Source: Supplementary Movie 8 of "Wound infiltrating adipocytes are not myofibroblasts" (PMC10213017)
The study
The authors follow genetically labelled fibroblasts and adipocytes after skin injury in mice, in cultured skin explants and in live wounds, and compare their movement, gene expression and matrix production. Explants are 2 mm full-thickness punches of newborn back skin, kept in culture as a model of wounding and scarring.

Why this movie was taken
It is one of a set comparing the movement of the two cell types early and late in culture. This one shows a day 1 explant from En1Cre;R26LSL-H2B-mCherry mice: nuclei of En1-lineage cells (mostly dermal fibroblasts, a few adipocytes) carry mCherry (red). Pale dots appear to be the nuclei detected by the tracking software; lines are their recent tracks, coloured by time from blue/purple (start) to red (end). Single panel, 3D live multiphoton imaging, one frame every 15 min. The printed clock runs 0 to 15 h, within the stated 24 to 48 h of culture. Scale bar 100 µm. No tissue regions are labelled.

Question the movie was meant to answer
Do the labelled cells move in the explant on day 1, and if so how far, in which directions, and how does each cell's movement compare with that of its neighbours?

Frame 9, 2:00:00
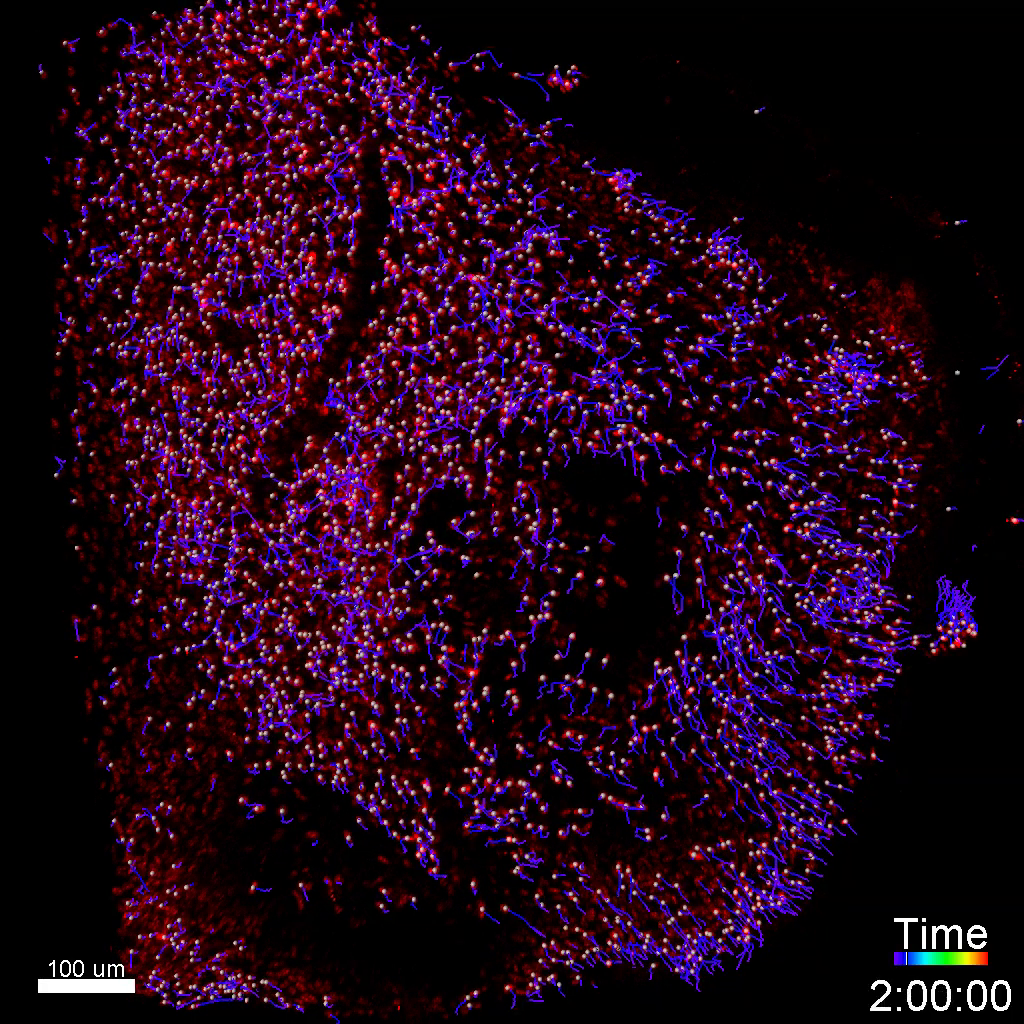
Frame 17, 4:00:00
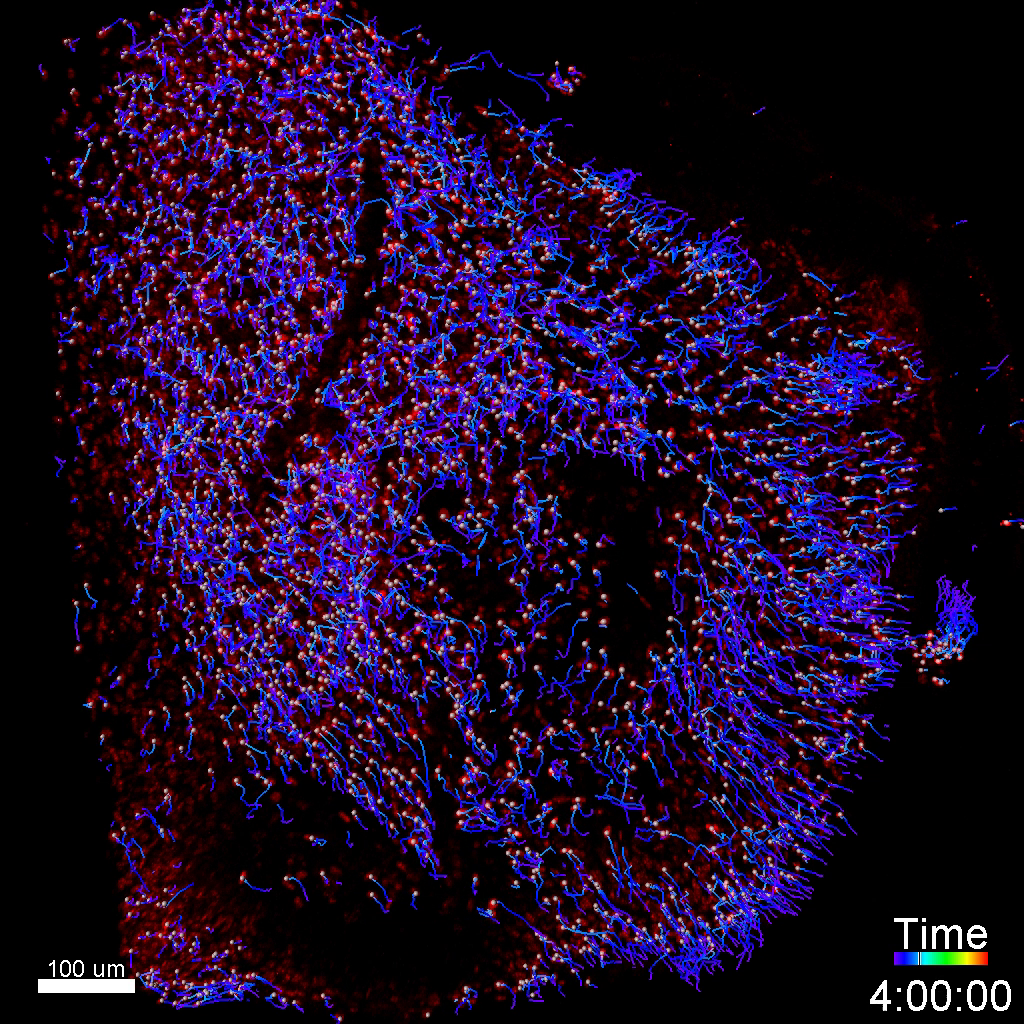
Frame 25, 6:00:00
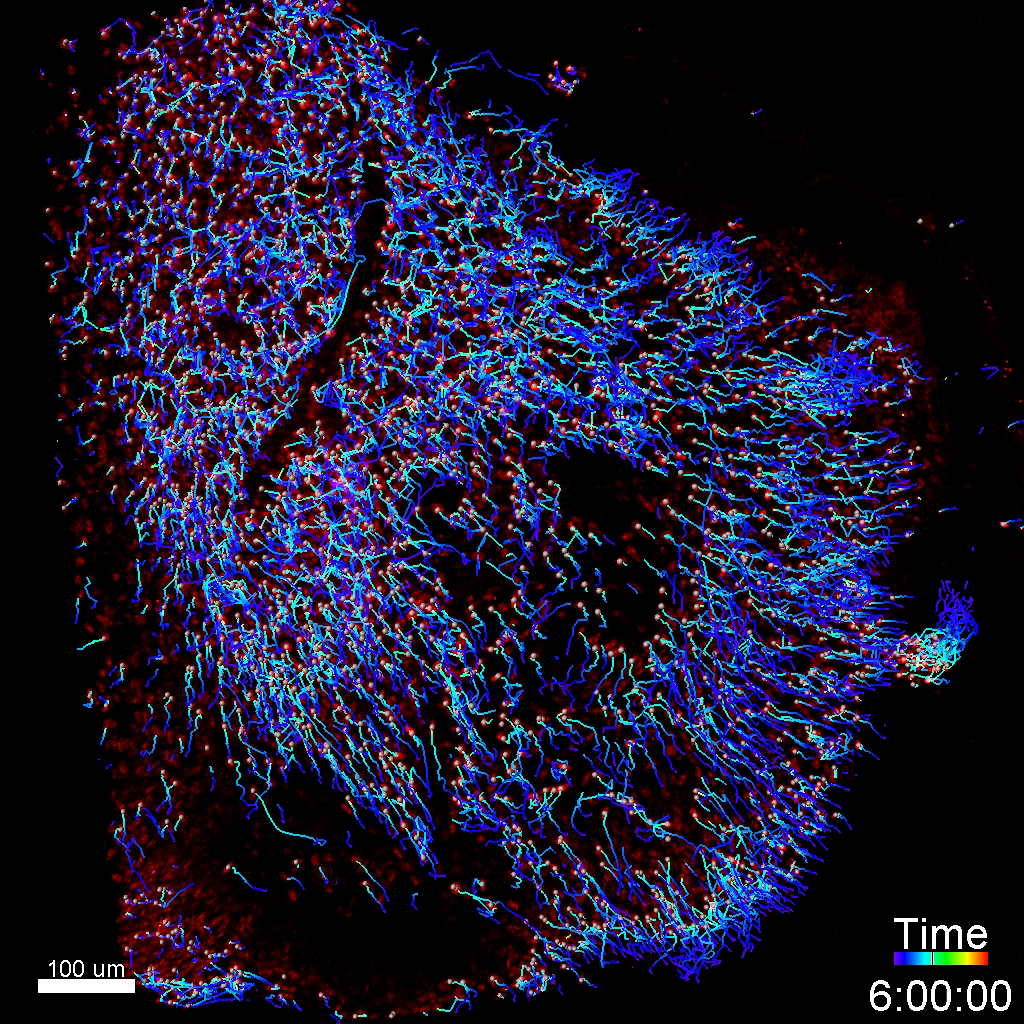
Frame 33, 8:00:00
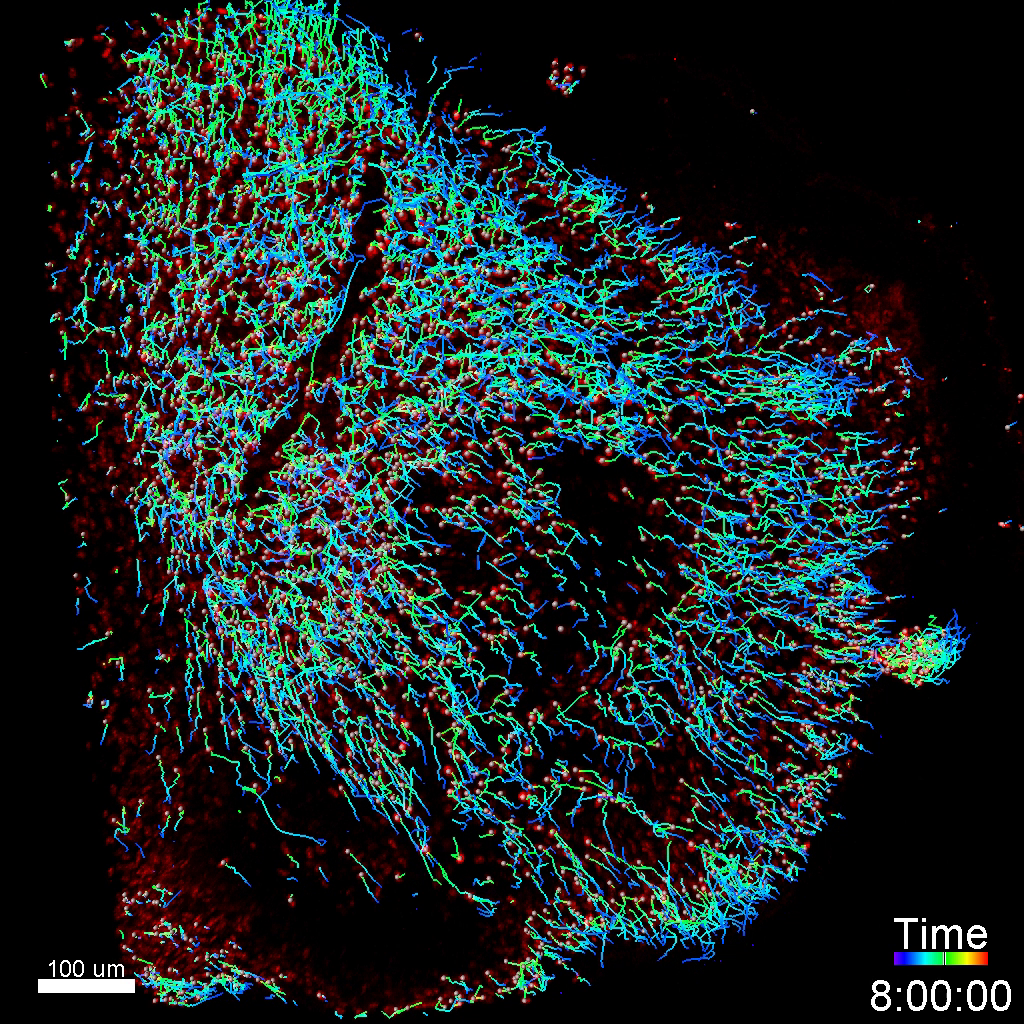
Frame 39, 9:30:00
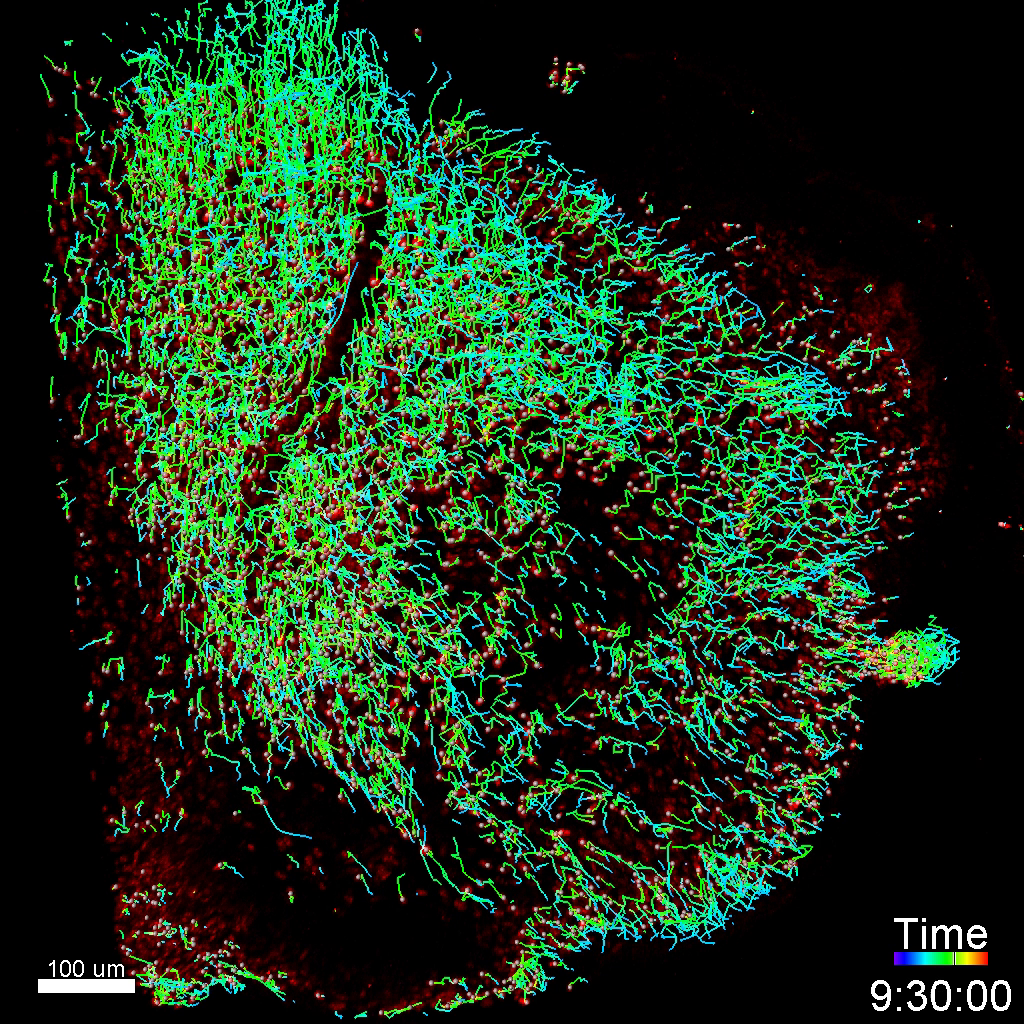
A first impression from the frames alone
Paths from several sides converge on the dense patch at the base of the cleft, not on the large gap or clearly on the geometric centre. Seen: before the first slip, the side rim moves across, the oblique edge moves obliquely inward, and the lower dense side moves up to the cleft base. Cells bordering the top of the large gap move away from it. Cells around the cleft base move little and in mixed directions. Inference: this crowded patch may be a contraction focus, or a stiff or anchored structure toward which softer tissue is drawn. The cleft with its widened lower end could be an unlabelled follicle or vessel, but its identity is unknown.

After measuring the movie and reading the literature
Cells move inward, but no special sink appears
In one cultured piece of mouse skin, labelled cells on several sides move inward together, but the crowded patch they seem to point at is carried along too and shrinks no more than the tissue around it, so nothing measured marks it as a special focus.

What could not be tested comes first. The movie is a flat projection of one explant, with no second day 1 En1 movie and no stain or force measurement. Depth, stiffness and mechanism are therefore open.

The first reader saw paths from several sides aim at a crowded patch below a dark cleft, with quiet, mixed movement there. The inward paths are real. The right rim, oblique edge and lower dense tissue all move inward, and cells above the large gap first leave it. Extended path lines meet near the cleft base in three of four two-hour windows, but loosely.

The quiet spot is not there. At the cleft base 26 of 28, 16 of 20, 17 of 19 and 13 of 15 nuclei move within 45° of their shared direction, and the patch behaves likewise. The patch is carried about 30 µm in eight hours.

The reader's own refutation test was the divergence minimum. It falls in the patch in 0 of 4 windows and 0 of 80 resamples, and in 0 of 8 tests at other radii. Over hours 2-8, 250 of 428 size-matched boxes contract more than the patch, and 175 of 300 random rings shrink more. A synthetic sink placed at the patch was recovered.

Three measurements lean the other way. Over hours 2-8 the patch contracts more than the whole-tissue mean, -0.137 against -0.081, because the rim stretches; the interior mean is -0.142. With mean motion subtracted, cells point increasingly toward the cleft base and patch, until only 3% of the tissue scores higher. Denser tissue contracts more in later windows. Subtraction favours the tissue centre by construction, and without it the best point lies outside the patch in 4 of 4 windows. A broad late contraction centre overlapping the patch is not excluded; a special sink is unsupported.

I favour broad, uneven contraction with tissue translation, strongest beside and above the sparse gap. Stage drift alone does not fit, since an isolated cluster hardly moves in hours 2-6. Curling could contribute: a day 5 explant in the paper is dome-shaped.

The source paper reports day 1 fibroblasts moving toward the explant centre, with tracks and velocities in Fig. 3 but no strain map. The nearest earlier paper, from the same group, describes swarming to scar centres at later stages. Movies 9 and 10 show regional, off-centre compression but are not replicates. What remains new is a strain description of one explant.

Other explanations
1. Local contraction focus in the patch (about 8%). For: the 4-8 h mean-removed focus and the 2-8 h contraction above the whole-tissue mean. Against: minimum in the patch in 0 of 4 windows, interior-average contraction, and expansion in 0-2 h (+0.042).

2. Stiff or anchored structure at the cleft base (about 7%). For: area 0.97 after 8 h, with 251/300 random rings shrinking more. Against: 175/300 over 2-8 h, which is unremarkable; it moves in order with its surroundings, so it is not anchored. Stiffness is untested.

3. Contraction toward the overall centre (overlaps the best explanation). For: the mean-removed line intersection (408-483, 470-523) lies near the nuclear centroid (447,486). Against: this is partly by construction, and peak compaction is off-centre.

4. Gap closure as the main driver (about 10%). For: gap area 0.75. Against: the gap's top rim first moves away, and compaction extends above the gap. The hole itself is too sparse for local fits.

5. Stage drift, settling or curling. Stage drift alone is weak: an isolated cluster outside the tissue (5-9 nuclei) moves about 0-1.5 px in median at 2-6 h while the patch moves about 10, and regions move in opposite directions. Curling is untested here; a day 5 explant in Supplementary Fig. 2a is dome-shaped, so projection effects are plausible.

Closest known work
PMC7648088 (passages opened) is nearest. Same: same group, 2 mm skin-fascia explants, En1Cre;H2B-mCherry tracking; foci of fibroblasts join swarms that move toward scar centres and contract skin. Differs: tracks at 72-96 h rather than day 1; the passages read give no divergence map against a local structure.

PMC10213017 (source, opened): day 1 inward movement toward the explant centre.

PMC6478854 (passages opened): single contracting myofibroblasts deform collagen over hundreds of micrometres, measured by PIV on gels with bead markers. It makes a point focus plausible, but in a gel rather than skin.

What is left as new: only a strain description of one explant, with compaction strongest beside a sparse gap.

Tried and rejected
- Path-line intersection as proof of a focus: loose, and dependent on the reference frame.
- Dense tissue as an incompressible raft, an idea in my first draft: dropped. Over 2-8 h patch area is 0.89 and cleft base 0.92 against a random median of 0.88, and denser tissue contracts more in later windows.
- A density rule across movies: rho is mostly negative here but +0.29, -0.01, +0.47 and +0.27 in the windows of movies 10 and 9.
- Mean-removed focus: leans toward the patch late; kept as counter-evidence.
- First bootstrap script returned no output; rerun in a check.

